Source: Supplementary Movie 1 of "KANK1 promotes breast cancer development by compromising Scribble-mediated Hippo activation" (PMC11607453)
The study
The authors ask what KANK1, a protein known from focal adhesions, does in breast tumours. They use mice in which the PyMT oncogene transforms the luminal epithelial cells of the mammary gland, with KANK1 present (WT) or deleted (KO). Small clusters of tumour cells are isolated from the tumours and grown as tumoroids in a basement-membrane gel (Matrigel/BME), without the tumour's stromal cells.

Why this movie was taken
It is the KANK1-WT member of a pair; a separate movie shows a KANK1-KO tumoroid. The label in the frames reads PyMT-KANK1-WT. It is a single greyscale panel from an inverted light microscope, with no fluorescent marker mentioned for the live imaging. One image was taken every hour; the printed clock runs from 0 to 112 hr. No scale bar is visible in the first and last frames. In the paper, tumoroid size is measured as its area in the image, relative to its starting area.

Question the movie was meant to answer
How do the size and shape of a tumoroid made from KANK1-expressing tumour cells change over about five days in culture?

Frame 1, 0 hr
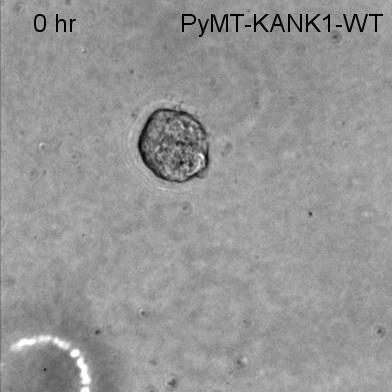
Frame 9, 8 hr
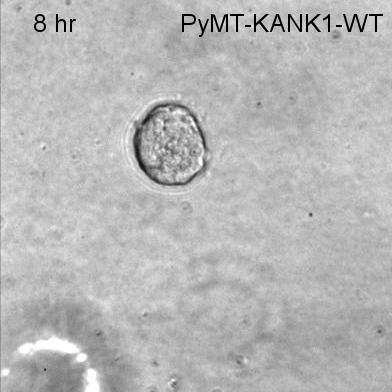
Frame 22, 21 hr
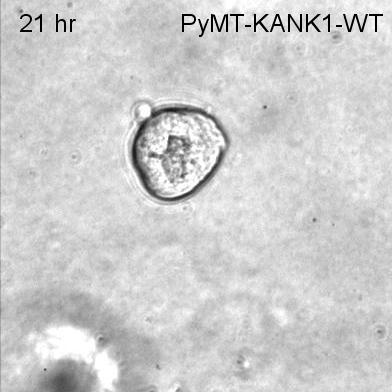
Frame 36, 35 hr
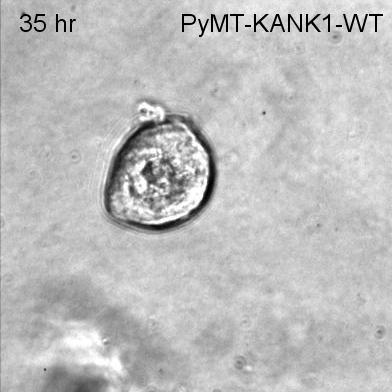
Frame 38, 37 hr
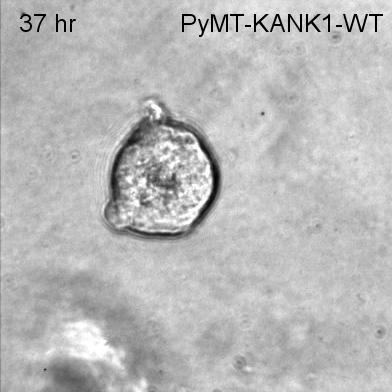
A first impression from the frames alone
Growth along one axis is almost entirely one-sided: one pole stays nearly pinned while the base advances. Seen: the pole beside the oldest shed body remains at nearly the same level in the gel from start to end, apart from small excursions. The base advances by more than twice the initial diameter, and the sides expand by roughly one diameter or somewhat less. The centre therefore travels a long way although most of the outline on one pole barely moves. Note 3 mentions an early shift, but the pattern lasts the whole movie. Inference: possibilities are strong adhesion or stiff gel at the pinned pole, migration superimposed on growth, easier gel displacement toward the base, or attraction toward the out-of-focus neighbour there. KANK1's established role at adhesion rims makes grip asymmetry relevant, but this movie does not test it. Stage drift or gel sag must be subtracted.

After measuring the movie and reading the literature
Tumoroid shifts as it grows; pole not pinned
One mouse breast-tumour cluster expands mostly to one side of its starting point even after the sliding gel is subtracted, but its apparently anchored pole is partly an effect of that slide, and four of the paper's five filmed clusters, three of them lacking KANK1, also end up well off their starting point.

The test that whole-body movement most needs came out mostly against it in this movie: the rear is not clearly vacated, and only 1 of 9 twelve-hour steps plainly requires translocation. Cause cannot be tested with these films.

The first reader saw one pole stay put for 112 h while the other advanced more than two diameters. In the raw picture that is correct: the top rim goes from y=110 to 121 and the base from 180 to 355, with a starting diameter near 70 px.

The picture is not the gel. Two marks in the optics never move, while gel specks slide down about 30 px and background texture moves +19 to +35 px everywhere measured, median +29 down and +11 right. Synthetic shifts are recovered well. The slide is toward the advancing base, so a pole that holds its place in the picture has moved about 18 px outward through the gel. 'Pinned' is partly drift.

The asymmetry survives. In the gel frame the front gains 152 px and the rear 16 px, and the centre moves 65 px, nearly one starting diameter, instead of 90. Using only gel to the left, right, above or below changes little (ratio of shift to radius gain 0.77-0.84). The ratio stays below 1, so biased expansion alone remains a serious rival; the step at 24-36 h (23.6 px shift, 8.7 px radius gain) is the best sign of body movement.

Four of the five filmed tumoroids shift by at least 0.4 diameter; MCF7-WT does not. The still rear recurs only in PyMT-KO. In MCF7-KO and MCF7-KO+TAZ the rear moves inward, which is real translocation. All three tumoroids lacking KANK1 shift, so KANK1 grip is not required; with one tumoroid per condition nothing more can be said.

The shift points within about 12 degrees of an out-of-focus neighbour whose bright patch also moves inward. That is one case, clipped and in another plane, and PyMT-KO shifts with no neighbour in view. It is a lead only.

The paper plots area alone. Fig. 3d and Supplementary Fig. 13b print the frames, so the displacement is visible but unremarked. Organoids moving through Matrigel are already described for chicken gut (PMC6514079). What is left is a modest new instance in a tumour model, and a warning to register frames before reading poles.

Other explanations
1) Growth or gel yielding biased to one side, without migration (about 20%): fits 6 of 9 12-h steps and the whole-movie ratio of 0.85 below 1; against it, the 24-36 h step.
2) Anchored pole: adhesion or stiff gel (about 10%): for, rear moves only 16 px against 152 at the front. Against, the gel above it slides with the rest of the field, with no resolved local distortion, and rears move inward in 2 of 4 other movies. No force readout.
3) Drift or sag alone (about 5%): leaves 65 of 89.5 px.
4) Segmentation error (about 5%): neighbour enters the first mask after 88 h, shed bodies at 48-56 h; end-points agree with kymographs.
Possible cause, overlapping 1 and the favoured account: attraction to the out-of-focus neighbour (about 12%). For: shift points within 1-12 degrees of its start position, for four by-eye guesses and all local gel subsets, and its bright lens moves right, x about 60 to 170. Against: neighbour centre lies at or outside the frame edge and in another plane; its growth and lensing could move the bright patch; n=1; PyMT-KO shifts with no neighbour in view.

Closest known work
PMC6514079 (opened by keyword passages), nearest: chicken embryo intestinal organoids in Matrigel; about one in ten actively move at 10-20 um/h, with rotation and fusion; warns that overlooked movement affects morphology. Same: epithelial bodies displaced through Matrigel in time-lapse. Differs: normal gut, much faster. Left as new here: only a slow (about 0.4 um/h average), off-centre displacement during tenfold growth of one PyMT tumoroid, measured against the gel.
PMC10163820 (opened by keyword passages): MMTV-PyMT organoids, collective invasion led by protruding cells in collagen I. Same tumour model; different matrix, protrusions rather than body displacement.
PMC10903482 (not opened; abstract): collective and rotational movement in human mammary organoids.
PMC10189430 (not opened; abstract): stem-cell spheroid migration and fusion in hydrogels, relevant to the neighbour rival.

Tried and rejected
First mask took in the neighbour after 88 h; replaced by stronger opening and rim tracing. Faint speck tracks that lost their target or jumped to a rim (UL71_131, L144_40, B332_97, B313_143) were not used. Scripts stopped with errors; only completed output is used. Neighbour dark-halo extent was uninformative. Gel pushing by the tumoroid was not resolved; some upper-right windows move +18 to +28 right against a +10 median, suggestive only. Front > rear along a tumoroid's own shift axis is true by construction, so the shift/radius ratio is preferred. That ratio is inflated by slow growth (MCF7-KO), so shift/diameter is also given. Path persistence is not general: net/path 0.76 main but 0.38 PyMT-KO and 0.18 MCF7-WT. Step counts with shift above gain in the other movies (9 of 9, 9 of 10, 10 of 10, 10 of 10) are not used as evidence of migration: even the near-stationary MCF7-WT scores 9 of 10, so jitter and shape change satisfy that criterion when growth per step is small. Synthetic shifts in the small movies are underestimated by up to 7%. The drift below the TAZ tumoroid (-5.9) differs from other subsets (about -20), so its correction is less certain.

